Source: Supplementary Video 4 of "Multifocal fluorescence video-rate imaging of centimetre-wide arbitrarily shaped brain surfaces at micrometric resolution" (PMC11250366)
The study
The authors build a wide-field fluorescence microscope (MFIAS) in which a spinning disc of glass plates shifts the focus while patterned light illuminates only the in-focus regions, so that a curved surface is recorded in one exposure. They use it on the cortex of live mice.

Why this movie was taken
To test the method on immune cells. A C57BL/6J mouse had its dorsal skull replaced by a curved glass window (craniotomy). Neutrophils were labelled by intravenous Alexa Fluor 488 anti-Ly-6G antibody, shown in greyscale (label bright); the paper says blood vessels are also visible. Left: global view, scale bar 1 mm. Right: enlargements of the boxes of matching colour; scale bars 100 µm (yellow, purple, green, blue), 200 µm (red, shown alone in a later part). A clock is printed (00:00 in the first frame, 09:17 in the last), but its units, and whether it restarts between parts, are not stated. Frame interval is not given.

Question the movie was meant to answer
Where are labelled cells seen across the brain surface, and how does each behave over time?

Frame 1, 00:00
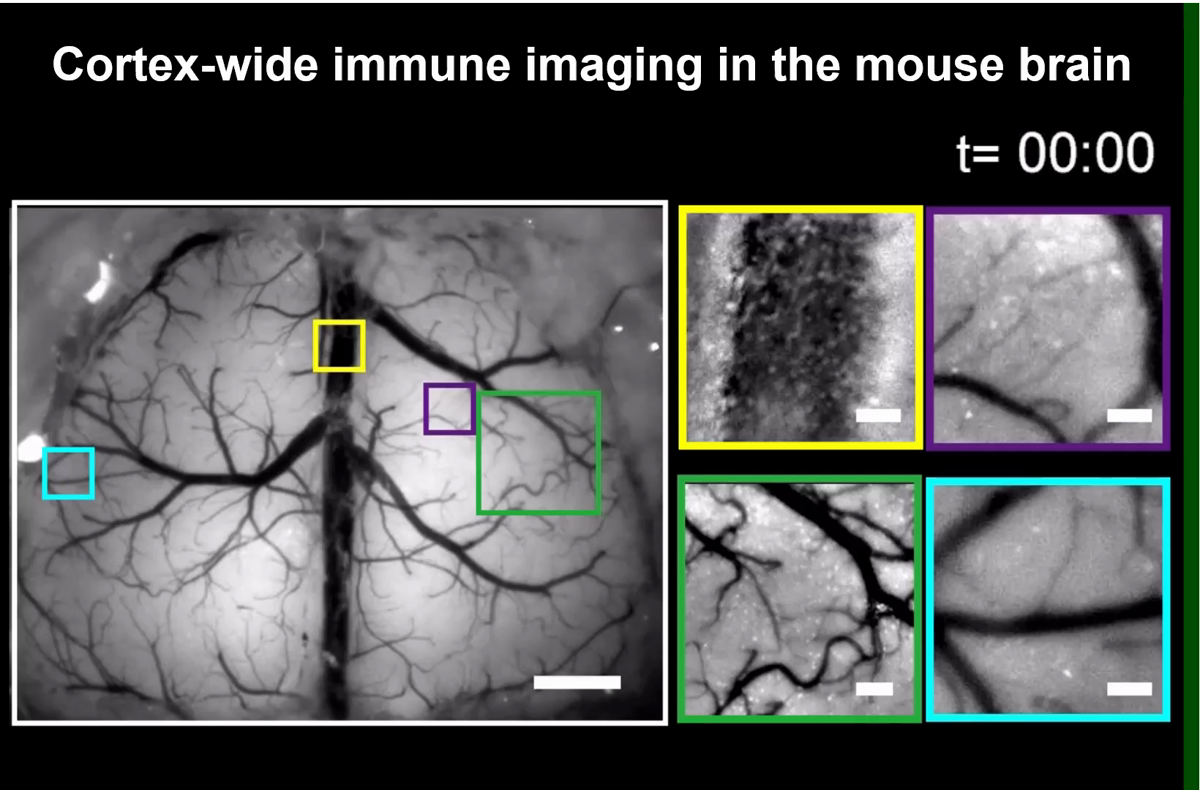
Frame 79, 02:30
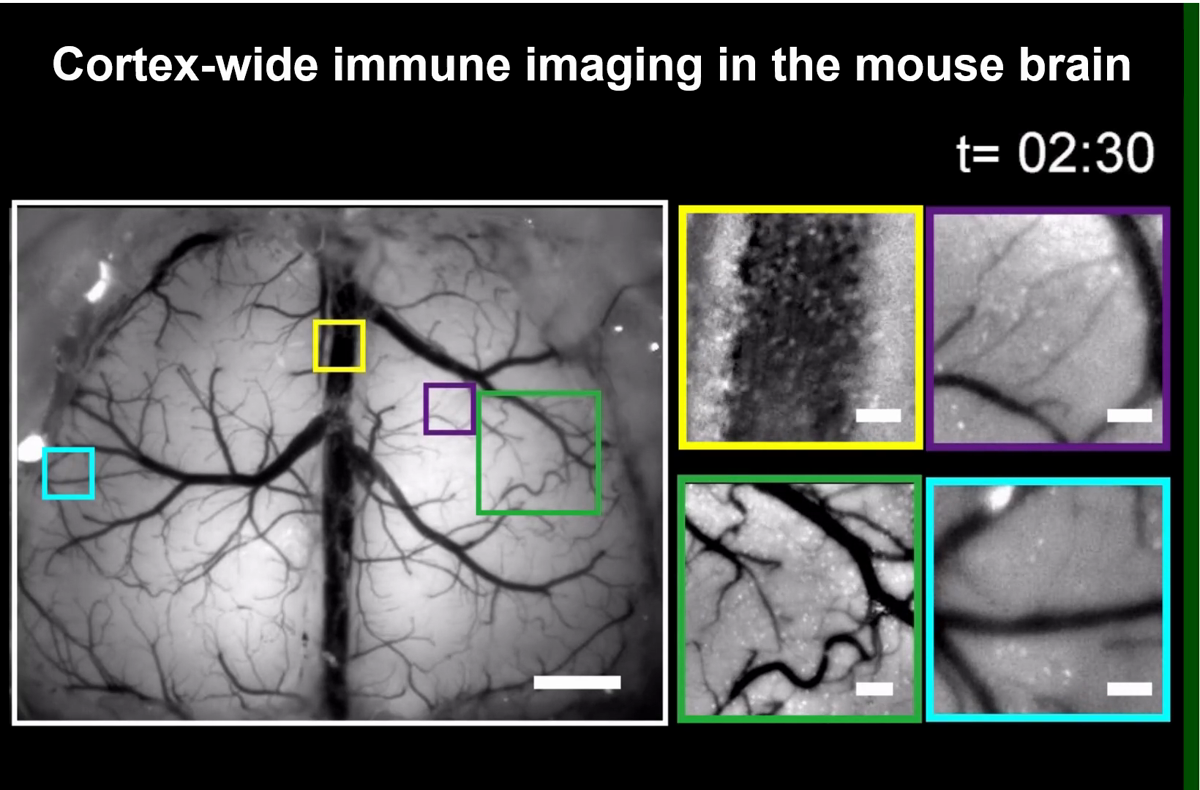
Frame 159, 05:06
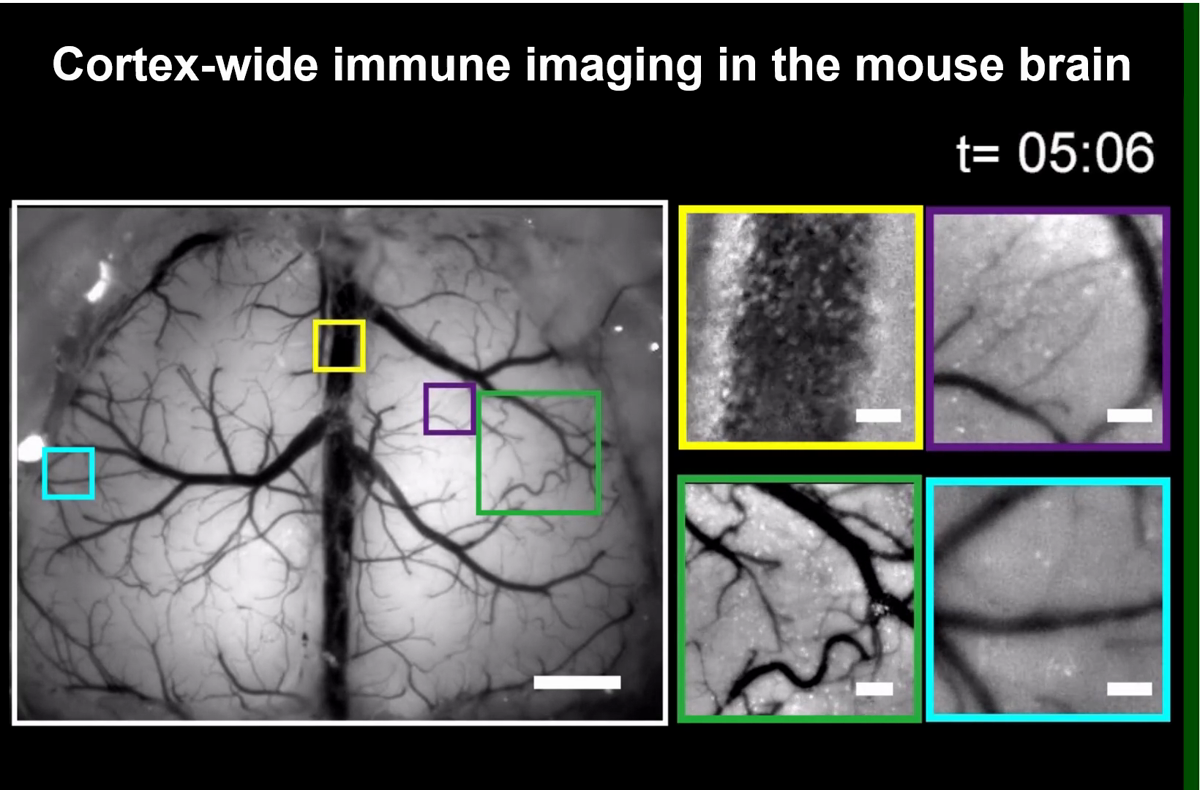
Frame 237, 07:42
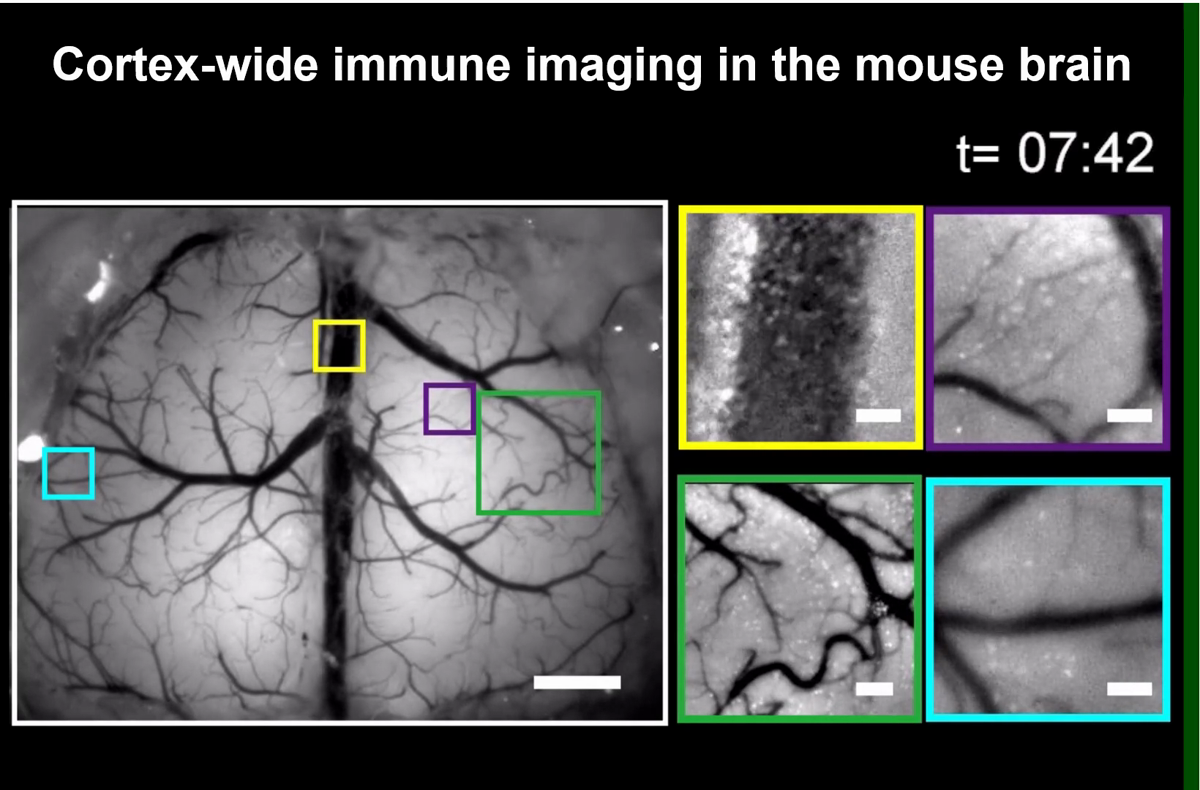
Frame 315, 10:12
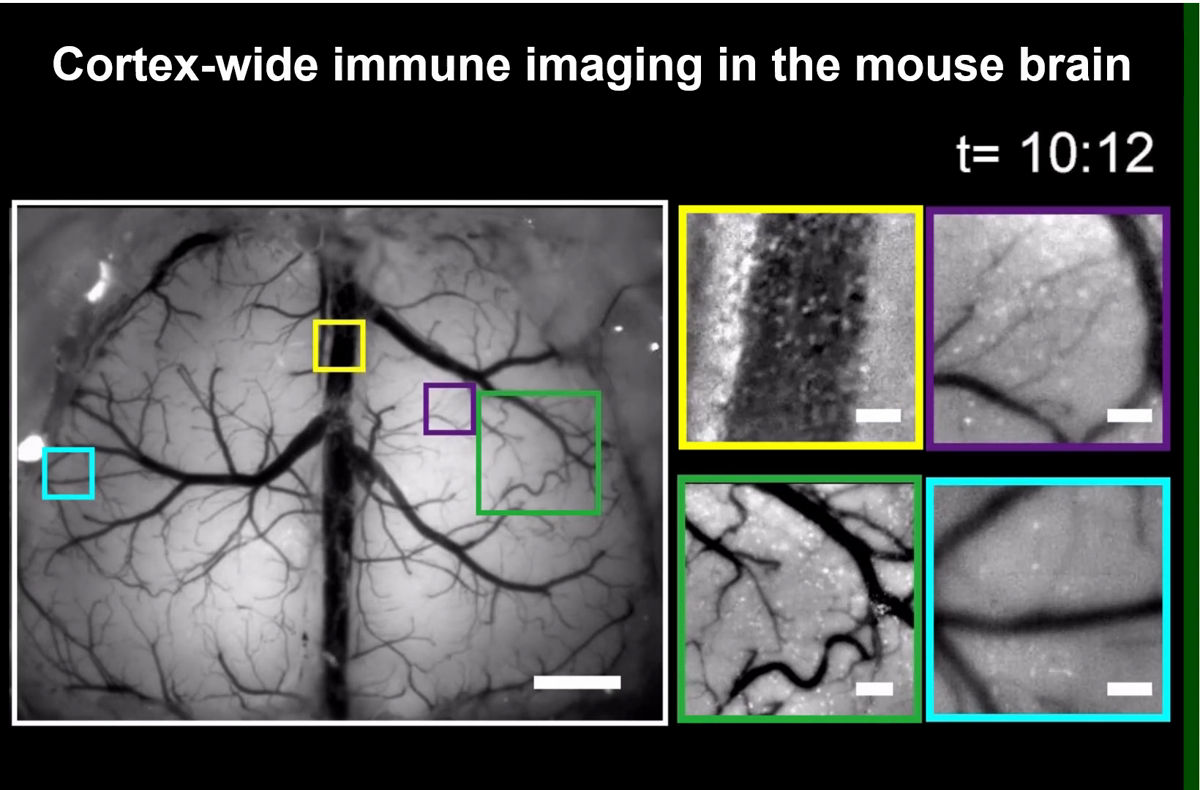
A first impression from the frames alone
A Ly-6G-labelled mass builds over about a minute on one vein wall, then loses half its signal within about 12 s. Seen: the body appears at the vein margin at 01:24, is still a small spot at 01:36, is larger at 02:12, and reaches about 70 by 45 µm at 02:30, over the lumen. Its signal falls by about half by 02:42. The growth is gradual and the loss abrupt. Known: a mouse neutrophil is roughly 10 µm wide, so even with blur this is more than one cell. Inference: cells were added one after another to a held clump until flow detached it, as expected for a neutrophil-platelet aggregate under shear. A single arriving object would not be expected to grow for a minute. Debris drifting into focus is the main rival.

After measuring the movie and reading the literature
Dark brain veins briefly fill with bright label
In one mouse, a spot on a brain-surface vein turned from dark to bright in about half a minute, stayed bright, then faded; nearby vessels also flipped briefly from dark to bright, so the glow probably lies inside the vessel, but whether it is a clump of neutrophils or labelled fluid without red cells cannot be told.

This rests on one body in one mouse. Depth, flow, plasma and platelets were not labelled or measured, so mechanism is untested.

The bright body is real. It lies on a surface vein in the cyan enlargement, brightens from frame 43 (01:20) and is also seen in the global view. Its described history needs correction. It does not grow from a small spot over a minute: from first detection the difference signal is about 60-67 µm long and 30-47 µm wide, and mainly its brightness changes. Most of the rise takes about 35 s, followed by a plateau with a dip. The sudden loss holds in the unclipped global view, by about half between 02:30 and 02:42, though those sums are noisy (control SD 113) and fading continues afterwards. The panel's own size at 02:30 is truncated by its edge and by saturation.

Most likely the material is inside the vessel. The dark lumen turns tissue-grey and then bright, 82-98% of the signal lies within the vessel outline (a measure biased upward by the dark background), and the mass shifts from one wall to the other. A second body appears near the site at frames 165-201.

A wider check changed my reading. Bright rings in the red panel, which I first took for drifting debris, trace vessel loops. Two loops near the top are darker than their surroundings in most kept frames (111 and 107 of 140) but brighter in 5 and 4; a corner loop is brighter in 1; a control vessel is dark in all 140. Vessel contents therefore do switch from dark to bright here. This supports red-cell-poor, labelled material, but it equally allows labelled plasma instead of neutrophils. One comma-shaped body, frames 611-619, remains ambiguous, and debris is not excluded for the cyan body.

Accretion is not shown. With a near-fixed footprint and strong absorption by blood, brightness does not count cells. A platelet clump torn off by shear is conjecture. Refocus is disfavoured, since neighbours keep their sharpness during the rise, but sharpness falls slightly later.

The paper pictures a bright body at this site in Fig. 4b without comment and shows neutrophil aggregation and resolution in Supplementary Fig. 8. Leukocyte-platelet aggregates and material leaving venules are known in septic mice (PMC4221155). What remains new is the time course and the dark-to-bright switching of lumens, in one animal. The full 5 fps recordings with plasma and platelet labels would decide it.

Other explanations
1) Labelled plasma gap or red-cell-poor stream from a side branch (about 25%, included above). For: fixed place, wall-to-wall shift, and the red-panel loops turn bright along their whole visible length. Against: this body is compact (about 65 x 44 µm) and far brighter (saturated); no feeding branch identified.
2) Neutrophil swarm on or around the vessel wall, outside the lumen (about 15%). For: the paper shows an aggregate beside a vessel. Against: in-vessel remnants.
3) Debris or label drifting under the glass (about 15%). For: a saturated blob lies at the window edge beside the box; no depth data. Against: my first examples of drifting debris were wrong. Ring and V shapes at frames 433-437, 489-493 and 593 coincide with vessel loops. The comma at 611-619 lies on the course of a faint vessel but its median brightness there (about 174) is near tissue (181), so it remains ambiguous.
4) Refocus: sharpness of neighbours is unchanged while the body rises (LoG SD 0.93-0.96, frames 31-91), and global summed signal rises. It falls later to 0.82, so a late mild focus or contrast change cannot be excluded.
5) Drift, repeated images, rescaling as the cause: excluded.

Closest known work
Nearest opened: PMC11250366 itself; same label and preparation, aggregation and resolution over tens of seconds to minutes. Left as new: this body's time course and fixed footprint, and the dark-to-bright switching of vessel lumens.
PMC4221155 (opened, passages): septic mice, leukocyte-platelet aggregates and NETs in venules, material detaching, flowing away and arresting; differs in organ, sepsis and labels.
PMC8089477 (opened, passages): neutrophil clusters enlarging in lung microvessels after E. coli; differs in organ and stimulus.
PMC9190083 (opened, one passage): brain NET imaging; no match in that passage.
PMC3610295, PMC3074458 (search openings only): leukocyte adhesion in brain vessels. One search for red-cell-free plasma gaps gave no direct match.

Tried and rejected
My own first reading of red-panel rings as drifting debris appearing in one step: withdrawn after checks (they follow vessel loops; the late comma rises over at least two steps; an earlier crop missed the panel top). Loss of a dark 'knob' at the site after the event (level 7 to 25-30): an unrelated vessel rose similarly, about 5 to about 24, so it is a panel-wide black-level change. Panel-summed signal: rejected for clipping and saturation. Movies 2 and 3: no Ly-6G label. Antibody clumping search: no direct match.

